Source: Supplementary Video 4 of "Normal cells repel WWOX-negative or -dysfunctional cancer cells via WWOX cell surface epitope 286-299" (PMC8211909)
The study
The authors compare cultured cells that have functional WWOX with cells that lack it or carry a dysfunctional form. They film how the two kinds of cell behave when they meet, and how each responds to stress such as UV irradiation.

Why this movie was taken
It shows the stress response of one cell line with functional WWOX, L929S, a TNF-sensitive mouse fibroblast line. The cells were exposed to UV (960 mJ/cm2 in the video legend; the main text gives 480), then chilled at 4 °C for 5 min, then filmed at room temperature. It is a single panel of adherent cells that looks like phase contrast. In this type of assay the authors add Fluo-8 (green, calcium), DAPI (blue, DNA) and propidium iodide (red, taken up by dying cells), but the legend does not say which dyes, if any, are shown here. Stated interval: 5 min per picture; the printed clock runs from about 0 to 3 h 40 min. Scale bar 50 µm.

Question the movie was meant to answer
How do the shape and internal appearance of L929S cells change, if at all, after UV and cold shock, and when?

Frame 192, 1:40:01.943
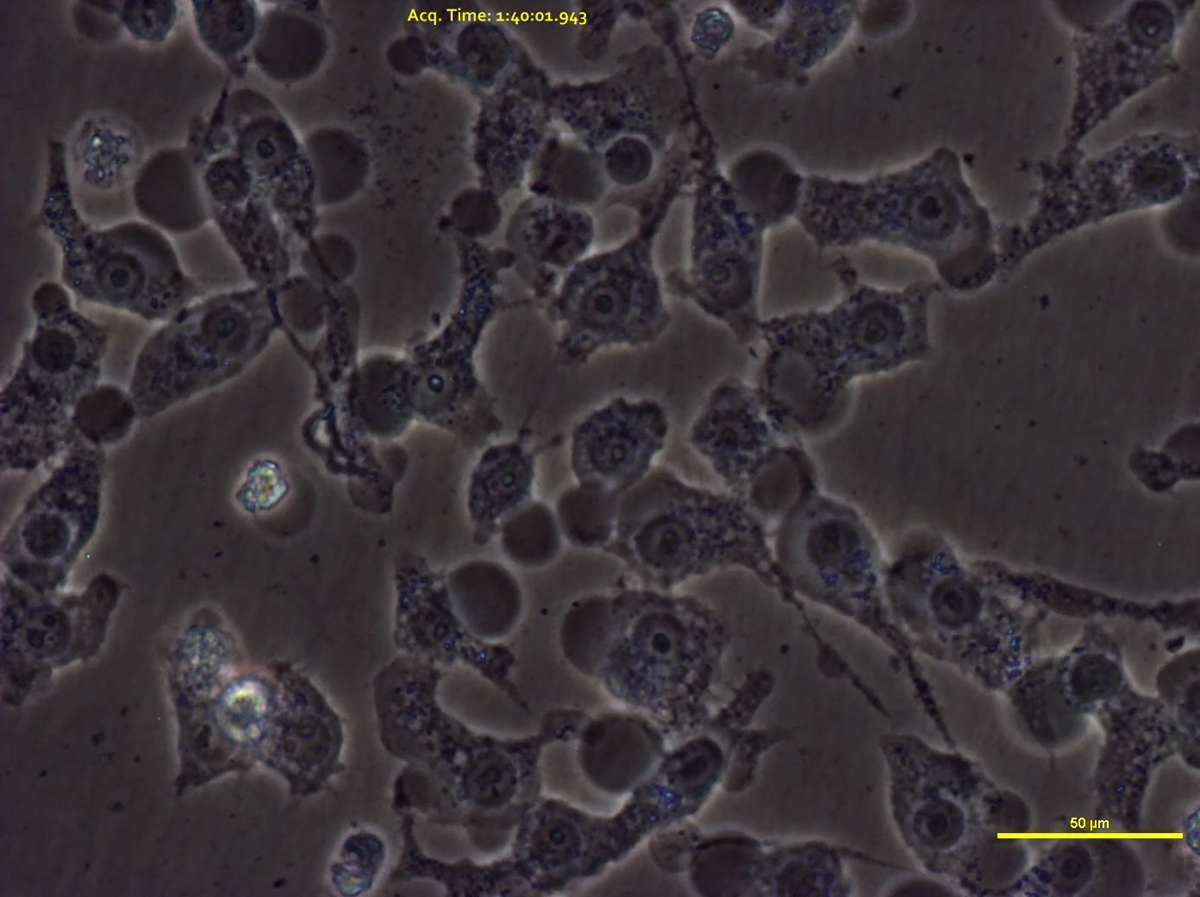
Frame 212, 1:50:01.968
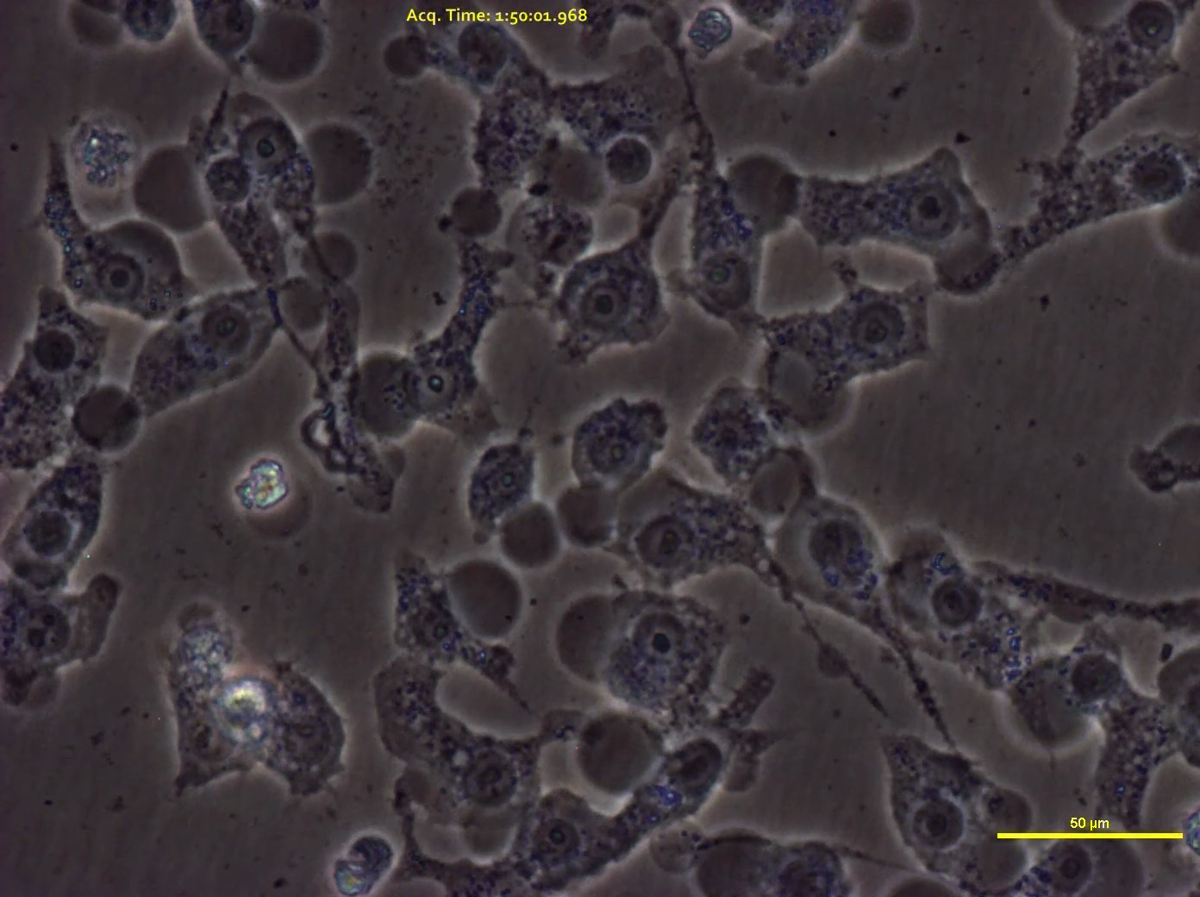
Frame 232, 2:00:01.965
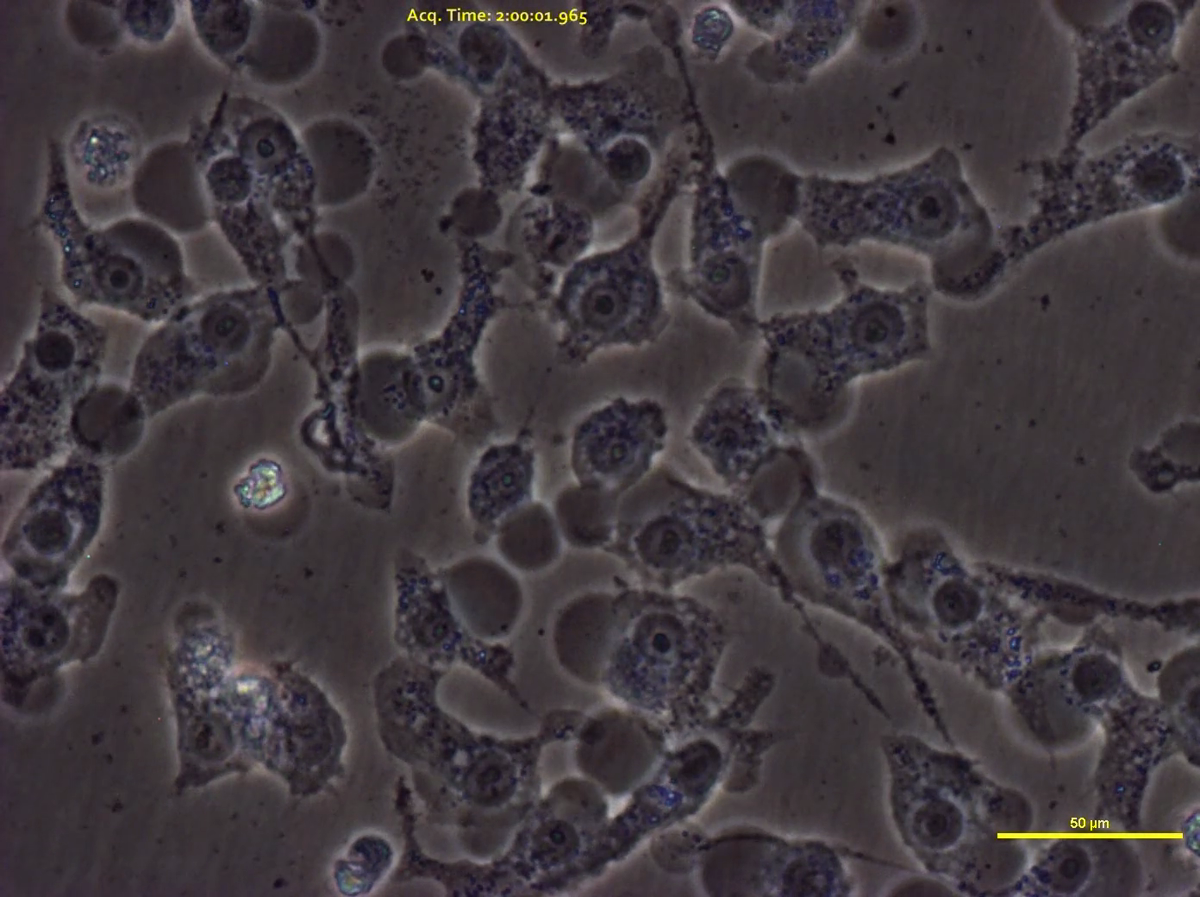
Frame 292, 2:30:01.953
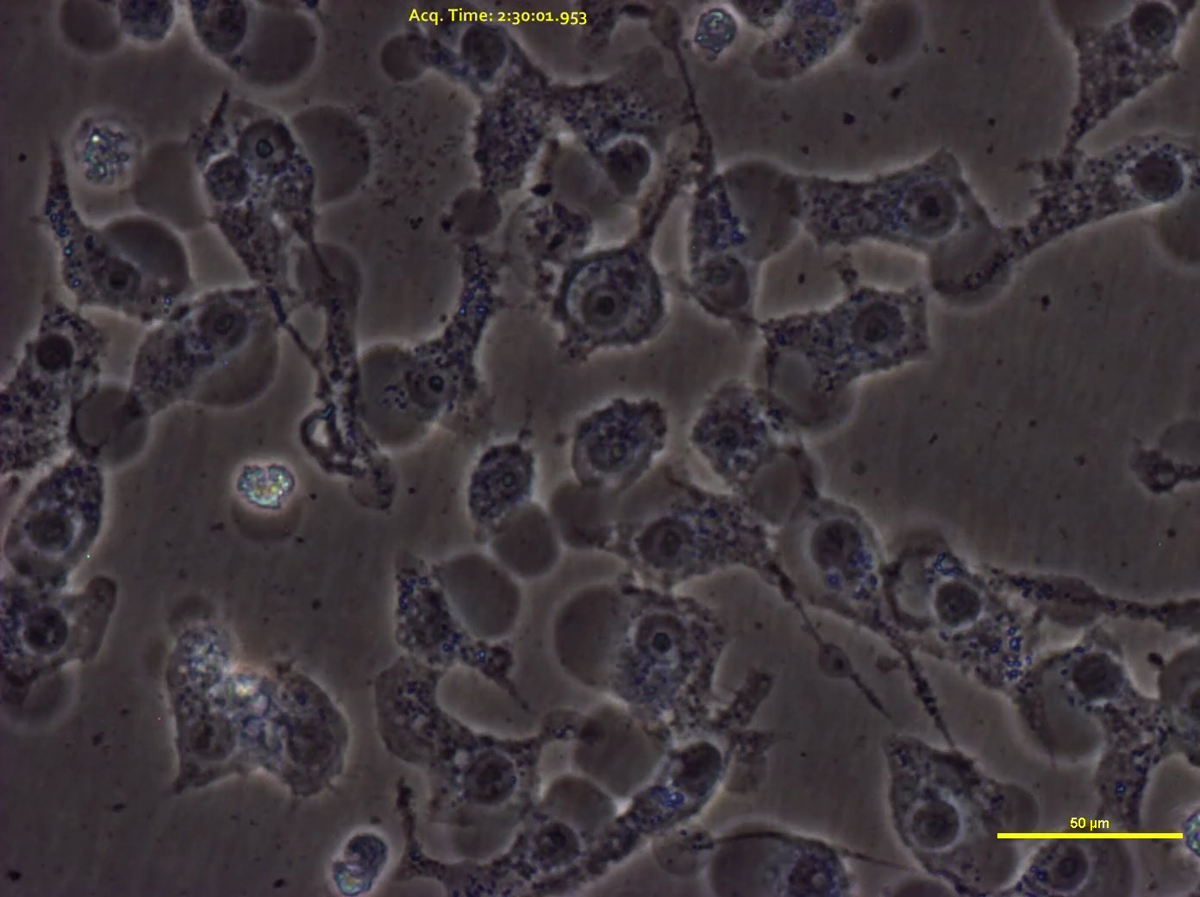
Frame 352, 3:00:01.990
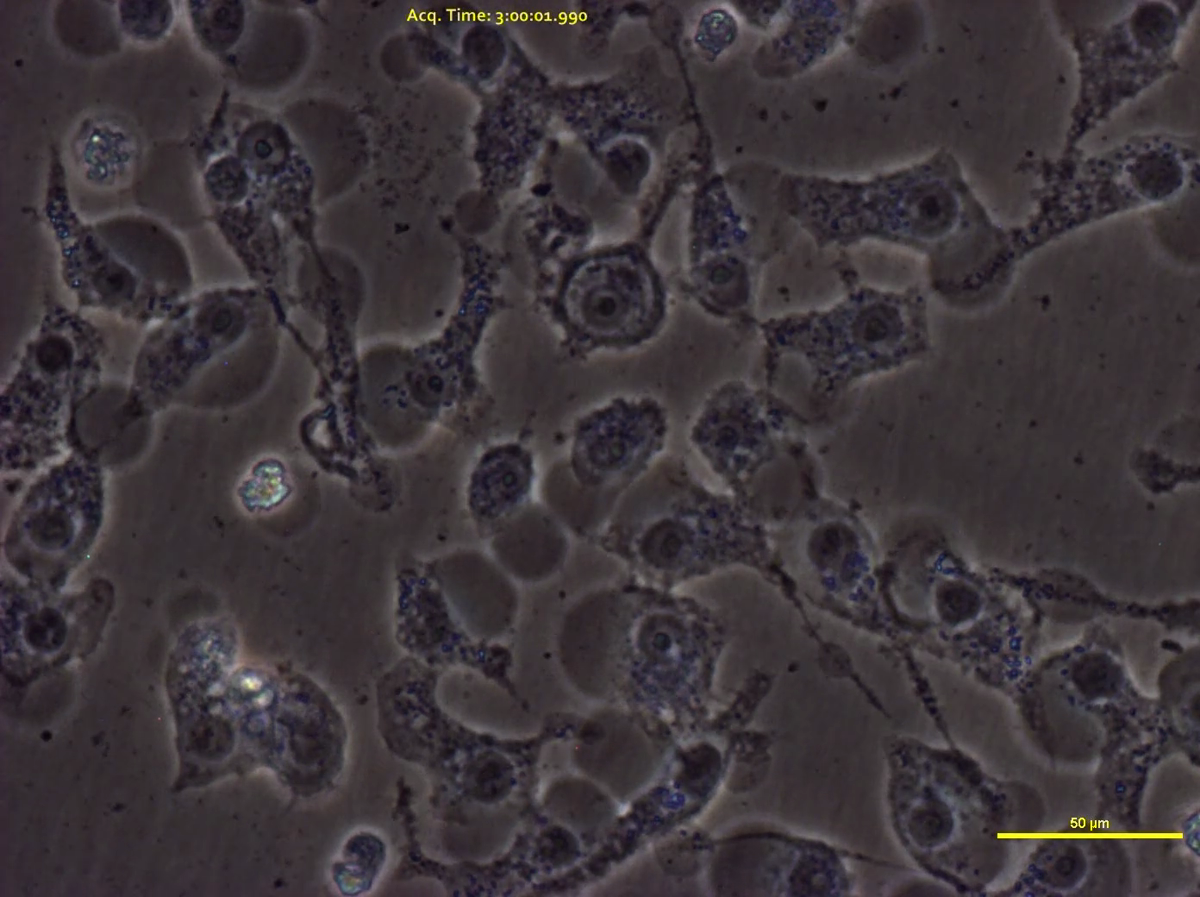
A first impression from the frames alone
Blebs from different cells press together like foam and stay separate. Seen: three smooth blebs that began as separate dark spheres touch from about 1:35-2:00. By 2:30-3:40 they have flattened faces, thin lines between them and an almost polygonal middle bleb. No partition visibly disappears. Established: a nearly flat face between two soft compartments implies similar pressures, and intact lipid membranes do not fuse spontaneously. Inference: the contact angles could serve as a dye-free tension gauge between cells. Contact may also limit growth, offering another reason why some blebs plateau. The notes treat each bleb as isolated.

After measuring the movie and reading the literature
Bubbles on dying cells flatten without visible merging
In one film of UV-damaged mouse cells, three contacts between smooth bubbles of neighbouring cells formed without any visible merging, and in the two contacts measured the bubbles flattened where they met, as expected of soft fluid-filled sacs.

What is untested comes first. Without a membrane dye, a z-stack or a dye-exchange test, this film cannot show that membranes touch, that pressures match or that contents stay apart. It can show shapes.

After UV and cold shock, L929S cells put out smooth dark blebs. The first reader noted three, from different cells, pressing together like foam. The file holds 45 real pictures with negligible drift. The upper pair meets at 1:10-1:15 and the lower pair at 1:25-1:40.

Two contacts could be traced, and both flatten. The lower bleb's face toward its neighbour goes from nearly circular to almost flat by 2:05-2:30, while the middle bleb's free arcs stay round throughout. A separate trace of the bright line agrees that it is nearly straight, and the line is pushed about 2 µm into the lower bleb. In 3 of 3 contacts in the field a line persists.

Several measurements go against a tidy foam picture. The middle bleb's face toward the lower one flattens only by about half. The lower bleb stays round for about half an hour after the halos join. Late outlines of isolated blebs also read low at times, so late values are noisy. The polygon does not last: from about 2:50 the upper line shifts back 3.3 µm and the middle bleb rounds up, but its partner's face does not. Reversibility is therefore one face of one contact.

Overlap at different heights is unlikely: two places with overlap in this field are darker, whereas these contacts are bright. But the line is as wide as an ordinary phase halo, so a thin fluid gap is possible.

The proposed growth limit is not supported. The middle bleb, touched on two sides, grew 61% after contact, and four of four blebs away from the trio stalled as well. The lower bleb did plateau, but its free side had stalled by then. The proposed tension gauge is unusable, since the rim lies in the halo.

The source paper describes the bubbles and the death but, in the passages, Fig. 1 and all pages of Supplementary Fig. 2, does not discuss contact, though stills show close bubbles. The nearest paper opened, on worm embryos (PMC3254656), already ties the curvature of a shared face to pressure difference and warns against simple soap-bubble readings.

Conclusion: real, ordinary behaviour of soft sacs, counted in three contacts of one movie and testable in no other supplied one.

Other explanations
1) Overlap at different heights (about 8%). For: 2D image. Against: bright line, not dark patch; shape change follows meeting. Decisive z-stack missing.
2) Phase halos of close but non-touching blebs (about 5% as the whole cause). For: line is as wide as a halo; A stays round for about 30 min after the halos join. Against: the line is pushed 2 µm into A. A thin fluid film remains possible.
3) Shape set by each bleb's own cell base or by cell movement (about 10% as main cause). For: A is flat along its own cell from early on; C moves late; C's face does not re-round. Against: arcs facing the neighbour flatten, B's free arcs do not.
4) Contact stops growth (under 5%). Against: B, and 4 of 4 blebs away from the trio. For: A plateaus after contact.
5) Small-pore fusion without loss of the line (not excluded, under 5%): no dye exchange test. Rivals overlap and need not sum to 100.

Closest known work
Nearest opened: PMC3254656 (passages), two-cell C. elegans embryo: curvature of a shared face reports the pressure difference, flat means little. Same physical principle; differs in living blastomeres, actomyosin tension and a fusion test, and it shows that the soap-bubble reading can mislead. What is left as new: only that blebs of different cells in bubbling death flatten each other without visible merging (3 contacts, 1 movie).
PMC4480731 (opened, passages): UV/cold-shock bubbling death including L929, one bubble per cell; contact not described in passages read.
PMC5386674 (opened, passages): hyaluronan-induced bubbling death; contact not described in passages read.
PMC8293990 (abstract only): pyroptotic swelling and blebbing.
Searches for bleb-bleb contact gave no direct match in open titles and abstracts.

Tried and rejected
A's outline after f362 jumps onto the cell body, so A's release-epoch curvature is not used; late F1 and F2 traces also failed; B's outline at f92 caught the wrong edge. C's outline is partly on an underlying lamella. A few kymograph edge points are outliers. Pressure ranking was dropped because of conflicting signs. Contact angles were not measured. Contact as cause of the plateau was tested and not supported. 'Reversible' was narrowed to one face of one contact after a check.

